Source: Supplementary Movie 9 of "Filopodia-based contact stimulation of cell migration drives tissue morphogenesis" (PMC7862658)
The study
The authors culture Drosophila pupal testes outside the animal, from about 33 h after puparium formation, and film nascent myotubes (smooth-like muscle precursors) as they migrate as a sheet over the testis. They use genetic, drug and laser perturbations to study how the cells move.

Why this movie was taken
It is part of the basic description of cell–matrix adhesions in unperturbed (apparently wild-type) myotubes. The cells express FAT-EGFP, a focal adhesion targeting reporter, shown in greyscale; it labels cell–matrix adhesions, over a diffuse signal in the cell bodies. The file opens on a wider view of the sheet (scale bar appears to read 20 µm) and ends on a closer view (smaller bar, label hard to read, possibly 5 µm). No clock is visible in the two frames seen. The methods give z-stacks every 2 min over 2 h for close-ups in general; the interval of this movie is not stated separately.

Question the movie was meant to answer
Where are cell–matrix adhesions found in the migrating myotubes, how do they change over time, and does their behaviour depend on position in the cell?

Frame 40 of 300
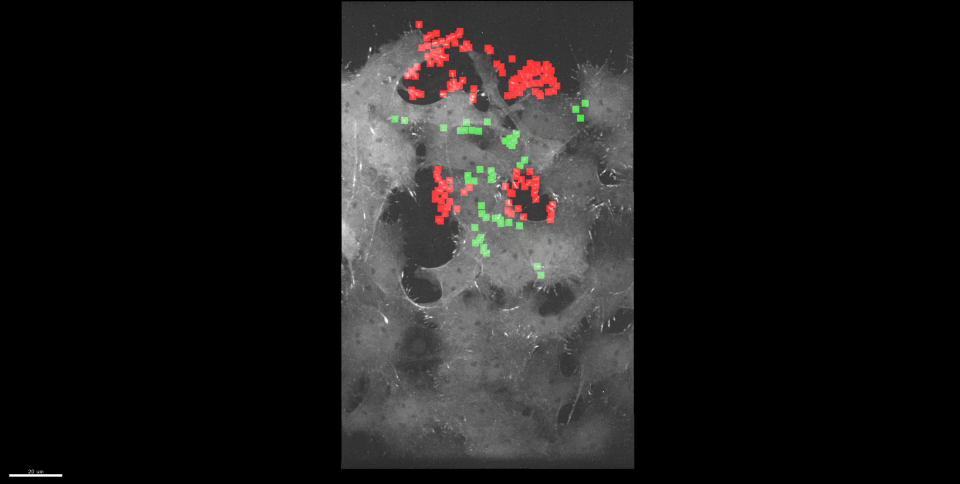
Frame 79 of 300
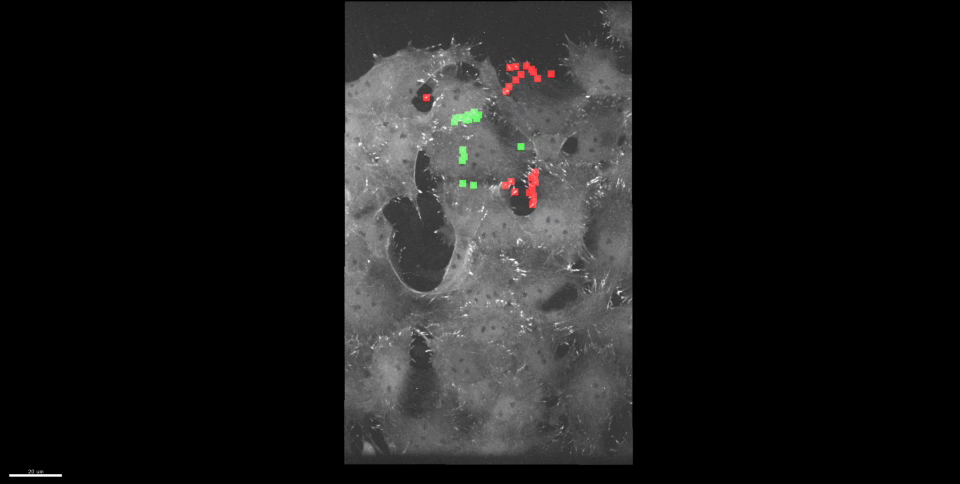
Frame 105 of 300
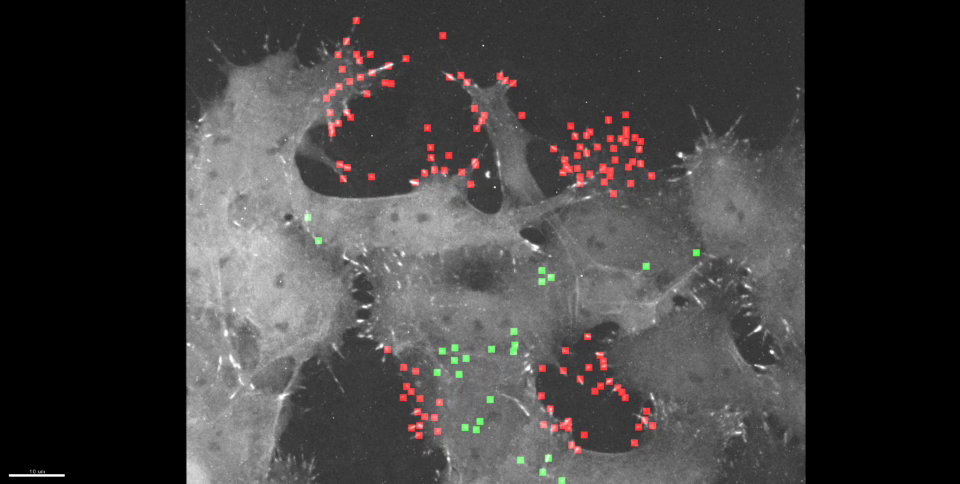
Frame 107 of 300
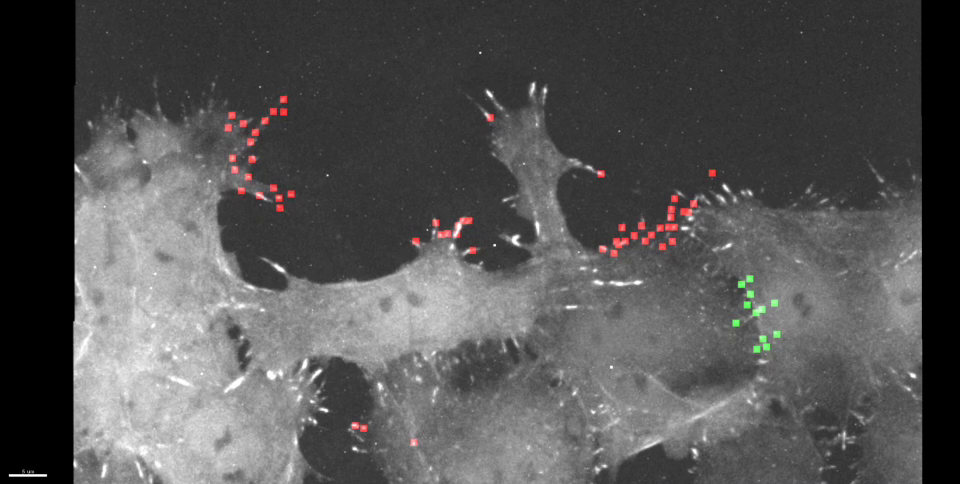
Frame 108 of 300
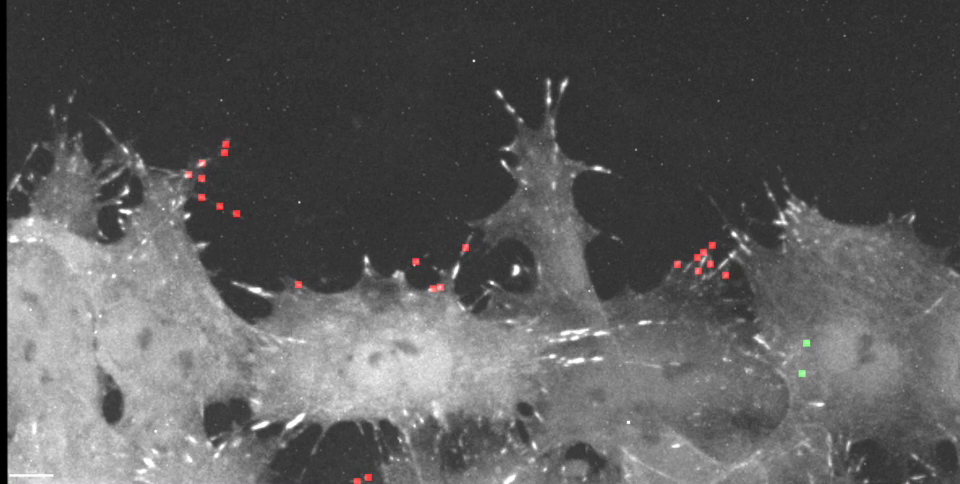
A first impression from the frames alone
The forward-facing free edge behind a gap is often smooth, while the lateral edges carry the adhesions. Frames show: the rear rim is a smooth FAT-EGFP-lined arc in the front bay (part of it, 125-154), in the large gap (69-94, 214, 244) and in the smaller gap (240-282), while streaks and spikes concentrate on lateral or forward margins. These rims are free edges facing the apparent direction of advance, yet they protrude less than the front row facing the same way. Inference: a free edge alone does not set protrusion. Lateral stretch, curvature or row position may suppress adhesions there and make gap closure anisotropic. Concave edges favouring contractile cables is known from other epithelia.

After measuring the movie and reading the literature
Smooth rear rims of gaps: real but inconsistent
In a migrating muscle-precursor sheet the rim at the back of some gaps is a smooth arc with few matrix adhesions; this fits adhesion-poor cable edges the paper already describes, and whether facing forward matters in itself remains open after mixed results in three testes' worth of movies.

Nascent testis myotubes move as a net-like sheet, so they have free edges around gaps as well as at the front. The question was whether the rim at the back of a gap, which faces the direction of travel, is smooth and adhesion-poor.

The evidence is mixed. Smooth arcs at the back of the front bay, the large gap and the smaller gap are plainly visible. Measured as streaks running across the rim, the rear rim was poorest in 3 of 4 gap groups, with bootstrap intervals excluding equality in 2 of 4. In the large gap the left flank is just as poor. The open front, by the same measure, is also lower where it faces forward, although many marked adhesions were removed there.

Elsewhere, wild-type gaps in Movie 13 lean the same way in 5 of 6 cases (p = 0.31), and the rear rim is lowest in all 4 curvature classes. Movie 10 shows no difference in streaks (6 of 12 gaps, p = 0.91). The cable-like signal along the rim disagrees between movies: it is stronger at rear rims in Movie 10 (9 of 12, p = 0.20) and weaker in Movie 13 (1 of 6), and in this movie's smaller gap it is lowest at the rear.

Edge shape matters in this movie, where inward-curved edges hold fewer streaks, but spikes make an edge look convex, and in Movie 10 the most concave edge is not the poorest. Curvature alone therefore does not settle it, and pixels from a few gaps over time are not independent.

In the one gap whose motion could be followed, the rear rim advanced about 9.5 µm, the left edge stayed still and the right moved in about 14 µm. A smooth rim need not be a stalled one.

The source paper already treats stretched, actin-cable free edges as a separate class and finds almost no adhesions on them (Fig. 3k). It shows such a cable with LifeAct (Fig. 3h'), at the rear side of a front cell, so cables are not confined to front-facing rims. It describes cables around larger gaps. Epithelial work links cables to concave and adhesions to convex edges.

The best reading is that some gap backs are adhesion-poor cable edges of the kind already described. The cause is untested: no actin, myosin or tension was recorded at these rims. What is left as new is a possible front-back polarity of gaps at equal curvature, for which I give about one chance in five. It needs many gaps in several testes, without overlay dots and with actin imaged.

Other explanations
1. Orientation rule at equal curvature. For: front-facing rim lowest in 4 of 4 curvature classes in Movie 13 WT and in most classes of this movie; in Movie 10 along-edge signal is 1.0-1.5 at rear rims against 0.45-0.88 elsewhere in 3 of 4 classes. Against: Movie 10 streaks show nothing, the large gap does not fit, the cable signal disagrees between movies, pixels and frames are not independent, few gaps. About 0.2.
2. Curvature alone. For: concave edges are poorer in this movie. Against: residual orientation difference; in Movie 10 the most concave quartile (0.27) is not the poorest (0.18-0.19). About 0.1.
3. Chance or identity of the cells behind a few gaps. For: gap-by-gap variation. About 0.07.
4. Artefact (dots removed, outline errors, oblique surface). For: M10 and wide outlines imperfect. Against: dot removal lowers lateral and front counts, working against the contrast; arcs are sharp; Movie 13 has no dots and shows it. About 0.03.
Separate point, inert rear rim: against it, in 1 of 1 gap with usable motion the rear rim advanced.

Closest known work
Nearest: PMC7862658 (the source, opened): same cells and reporter, adhesion-free cable edges quantified, gap cables described. Left as new: only the comparison of rear, lateral and front rims within gaps, which is unsettled.
PMC10482382 (opened, passages): MDCK edges form actin cables where concave and focal adhesions where convex; epithelial, in vitro.
PMC4510701 (opened, passages): gap curvature sets crawling versus purse string; cable actin and phosphomyosin highest at concave parts; no migrating-sheet axis.
PMC5769643 (opened, passages): myosin II and N-cadherin in testis myotube migration; nothing on rim adhesions in the passages returned.
Abstract opening only: PMC8126771 (asymmetric neuropore closure), PMC12527913 (curvature-dependent closure mode).

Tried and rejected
Blob counting: cable lines gave false adhesions. First per-gap run: no output. Absolute thresholds outlined the wide view and Movie 10 poorly; local thresholds were better but imperfect, so the Movie 10 null is weak. Large-gap motion was discarded because its outline merges and splits. Curvature alone was rejected as a full explanation. Lifetime was not measured. Movie 1 was too coarse for an actin check of rims.

